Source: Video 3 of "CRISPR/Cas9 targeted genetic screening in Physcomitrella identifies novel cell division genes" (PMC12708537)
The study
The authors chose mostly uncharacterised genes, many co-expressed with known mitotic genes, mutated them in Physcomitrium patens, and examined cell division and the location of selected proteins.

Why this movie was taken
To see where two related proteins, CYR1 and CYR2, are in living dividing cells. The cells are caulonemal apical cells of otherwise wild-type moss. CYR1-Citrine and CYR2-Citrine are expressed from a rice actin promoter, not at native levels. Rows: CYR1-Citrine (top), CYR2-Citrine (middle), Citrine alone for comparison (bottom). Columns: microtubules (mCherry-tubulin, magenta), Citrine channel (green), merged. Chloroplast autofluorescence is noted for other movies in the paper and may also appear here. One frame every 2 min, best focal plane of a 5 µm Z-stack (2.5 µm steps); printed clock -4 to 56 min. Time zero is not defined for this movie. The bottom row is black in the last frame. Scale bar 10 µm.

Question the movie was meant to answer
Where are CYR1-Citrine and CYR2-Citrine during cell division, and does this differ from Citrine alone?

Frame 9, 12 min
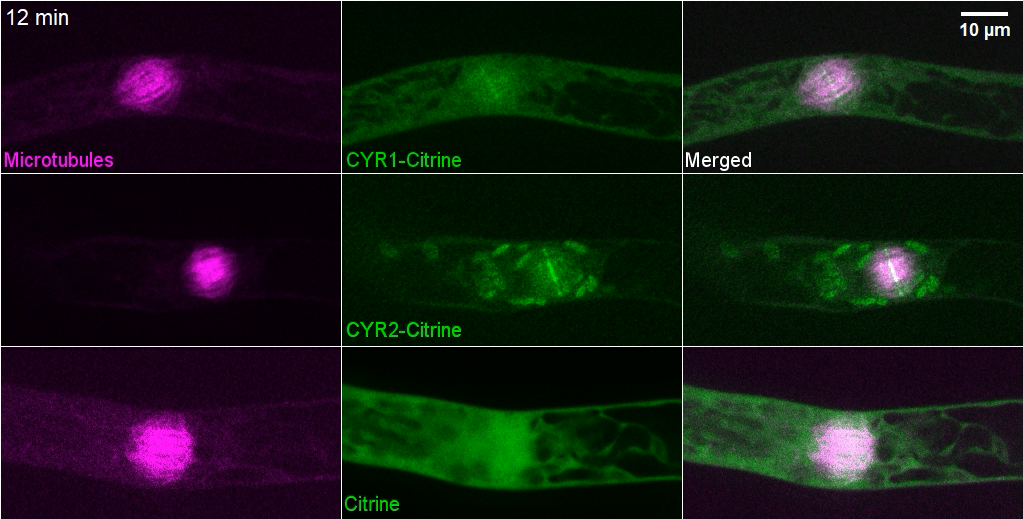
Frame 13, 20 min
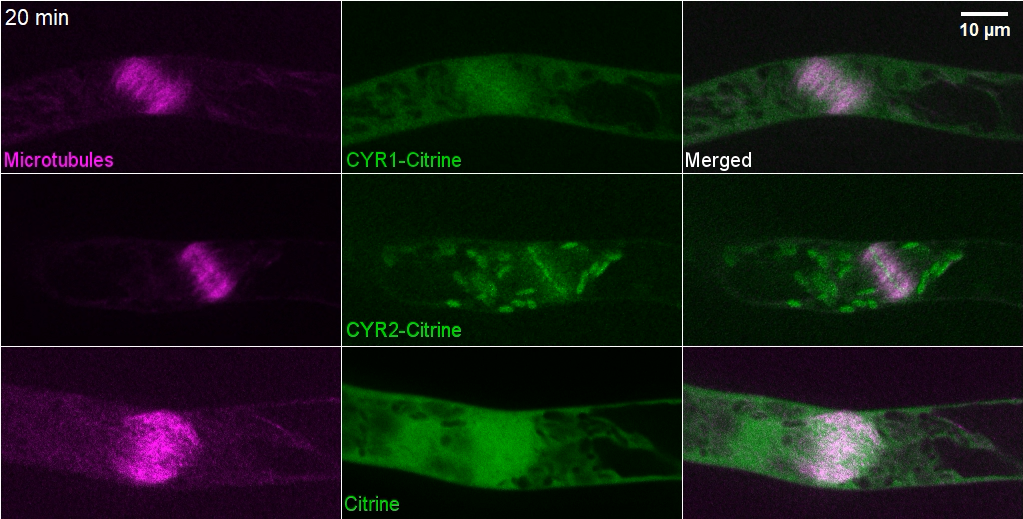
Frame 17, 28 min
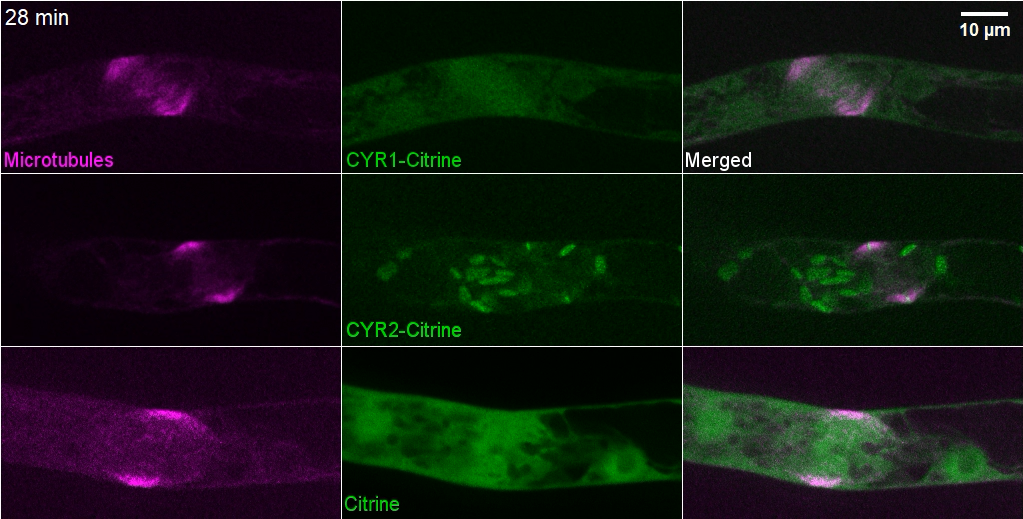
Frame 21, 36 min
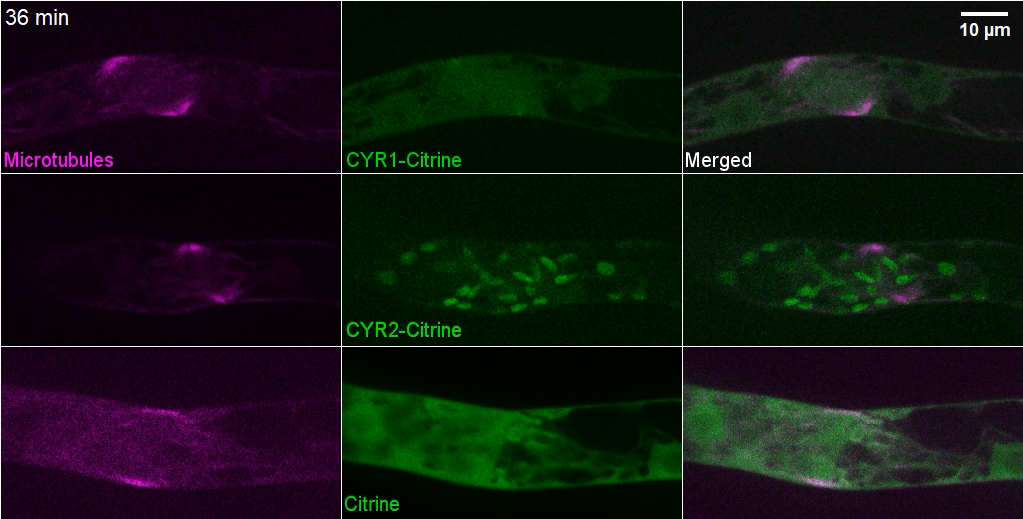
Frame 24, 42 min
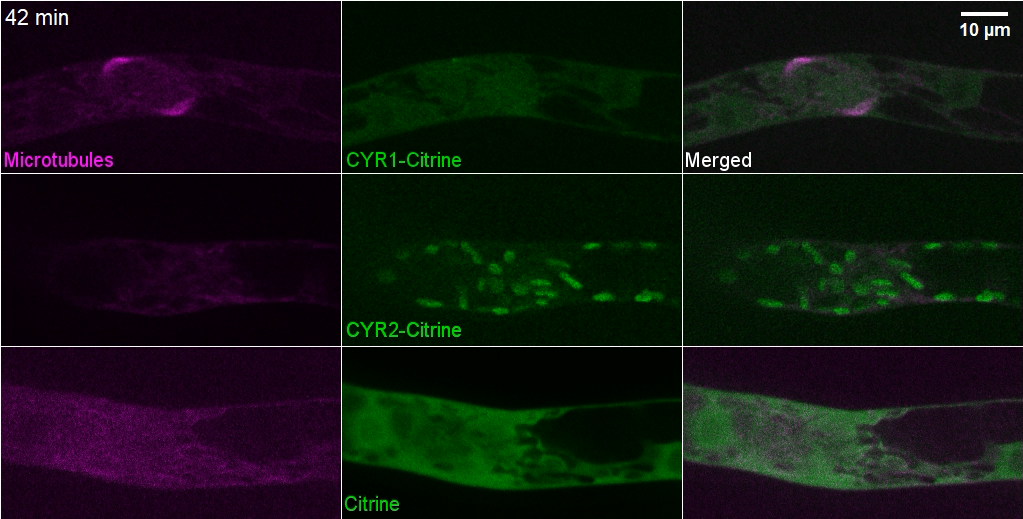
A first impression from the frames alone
CYR1 binds in two phases: a brief early midplane line, then late specks at the closing plate edges. Seen: a CYR1-Citrine line appears at about 10 min, is sharpest at 14 min and nearly merges with the cytosol by 20 min while tubulin still spans the disc. From about 28-30 min small specks appear inside the marginal tubulin patches, and one persists to 48 min. Whole-cell signal falls too little to explain the early loss by bleaching. Inference: CYR1 prefers young midzone, both at first assembly and where the edge docks with the side wall, or a limited bound pool is spread too thin on the large disc and concentrates again at the edge.

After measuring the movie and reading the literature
CYR1 leaves plate centre, ends at plate edges
In one dividing moss cell the CYR1 protein marks the middle of the young cell plate, fades there over about ten minutes, and then shows as two tiny spots where the plate meets the side walls; in one cell its sister protein CYR2 makes the same change without a break, but for CYR1 the step in between could not be seen.

Plant cells build a new wall from the inside out. A microtubule array, the phragmoplast, starts as a disc and becomes a ring that travels to the side walls. The first reader saw CYR1 on it twice: early as a line across the disc, late as specks at the rim.

Both sightings hold in the one CYR1 cell. The line appears at 10 min, peaks at 14 min and declines smoothly; it is weak but probable to 24 min and undetectable from 26 min, when an injected line of 10 grey levels would be found. Fluorescence falls only 6% from 14 to 22 min, so bleaching is not the cause. Specks are marginal at 26 min and clear by 28-30 min, smaller than the tubulin patches and absent from the one Citrine-only cell.

Whether these are two phases or one cannot be settled here. The deciding tests, full Z-stacks of several CYR1 cells and FRAP, are not available. The test I could run came out against simple continuity: between 20 and 24 min no CYR1 spot was found moving outward, although spots as strong as the later specks would have been detected; spots half as strong mostly would not. Yet in the one CYR2 cell, whose line is about twice as strong, the change is unbroken: line and edge points coexist at 24 min, and the edge points remain when the centre clears. CYR2's edge points also brighten as they reach the walls. I therefore favour, at about 60%, one disc-to-rim transition that is partly hidden in CYR1 by cytosol and strengthens at the walls. Real rebinding at docking, and dilution followed by concentration, remain open.

CYR1's line also weakens before central microtubules do. Disc growth plus bleaching predicts 10.8 at 22 min; the measured value is 4.7. Relative to background CYR1 falls about fourfold while CYR2 hardly changes. With one cell each, this may reflect stage, expression or focal plane. Video 2 holds another CYR1 cell with edge patches, but starts too late and exists only as a merged image. SpinMi, another midzone protein, has a line whose fade I measured and edge signal by eye only.

The source paper says both signals expand and fuse with the cell boundaries; its Figure 3 shows only the early line. The nearest known case is moss myosin VIII, which tightens from midzone to a leading-edge ring; Arabidopsis MAP65-3 and SAC9 behave alike. What remains new is small: these two proteins, and CYR1's early fade.

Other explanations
1. Two binding phases, with new binding or strengthening when the edge docks, as the first reader proposed (about 15%). For: no CYR1 rim spot at 20-24 min at a strength that would have been detected; CYR2 edge points brighten on arrival. Against: CYR2 has edge points before and without loss of the line; the CYR1 line persists to about 24 min; half-strength rim spots would be missed.
2. Limited bound pool diluted on the growing disc, then concentrated again (about 15% as main cause, likely a contributor). For: disc diameter grows 45 to 71 px from 14 to 22 min; dilution plus bleaching predicts 10.8. Against: measured 4.7, and net line times diameter squared falls to 0.41, while in CYR2 it stays above its starting value until 24 min.
3. Focus or best-plane choice (about 10% as main cause). For: three planes 2.5 µm apart, one shown. Against: tubulin disc stays visible, decline is smooth, CYR2 keeps its line. Cannot be excluded.
4. Bleaching: rejected for the early fade (6%), but lowers late sensitivity.
5. Tubulin bleed-through as source of the specks: under 5% in the main movie (specks smaller than patches, none in 1 Citrine cell). In Video 2 it remains possible (merged image only, green-red correlation about 0.5).

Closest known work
Nearest: PMC4171706 (opened). In moss protonema Myo8A-GFP is first throughout the phragmoplast midzone, then tightens into a ring at the leading edge that reaches the cortex. Same organism, same kind of sequence; different protein, 3D views, and a separate cortical ring. What is left as new is only that CYR1 and CYR2 (one cell each) show midzone line then edge points, and that CYR1's line fades early.
PMC12708537 (source, opened): expansion to cell boundaries, no time course.
PMC11074315 (opened): Arabidopsis MAP65-3 moves from interior to leading edges; several partners behave alike.
PMC10355833 (opened): SAC9 and MAP65-3 first on the whole plate, then at leading edges and absent at the centre.
PMC13323771 (opened): Kin-12A at the outermost edge, Kin-12F lagging, so related proteins can differ at the rim. Moss kinesin-12 work (Yamada et al. 2025) was not returned by the searches and not read.

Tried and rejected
First ridge search with free angle picked cell edges late on; replaced by a search near the known plane with shifted-plane nulls. The 35-45 px CYR1 segment reads 10-13 before the disc reaches it, a cell-boundary effect, so specks were tested against other wall positions. A moving CYR1 rim was sought at 20-24 min and not found. CYR2 central values at 34-36 min are chloroplasts. Measuring SpinMi: the centre line is clear (99 falling to about 28 between frames 10 and 18), but the edge values are erratic and mixed with chloroplasts, so its late edge signal is by eye only. Video 2 edge patches were not counted because of possible bleed-through.

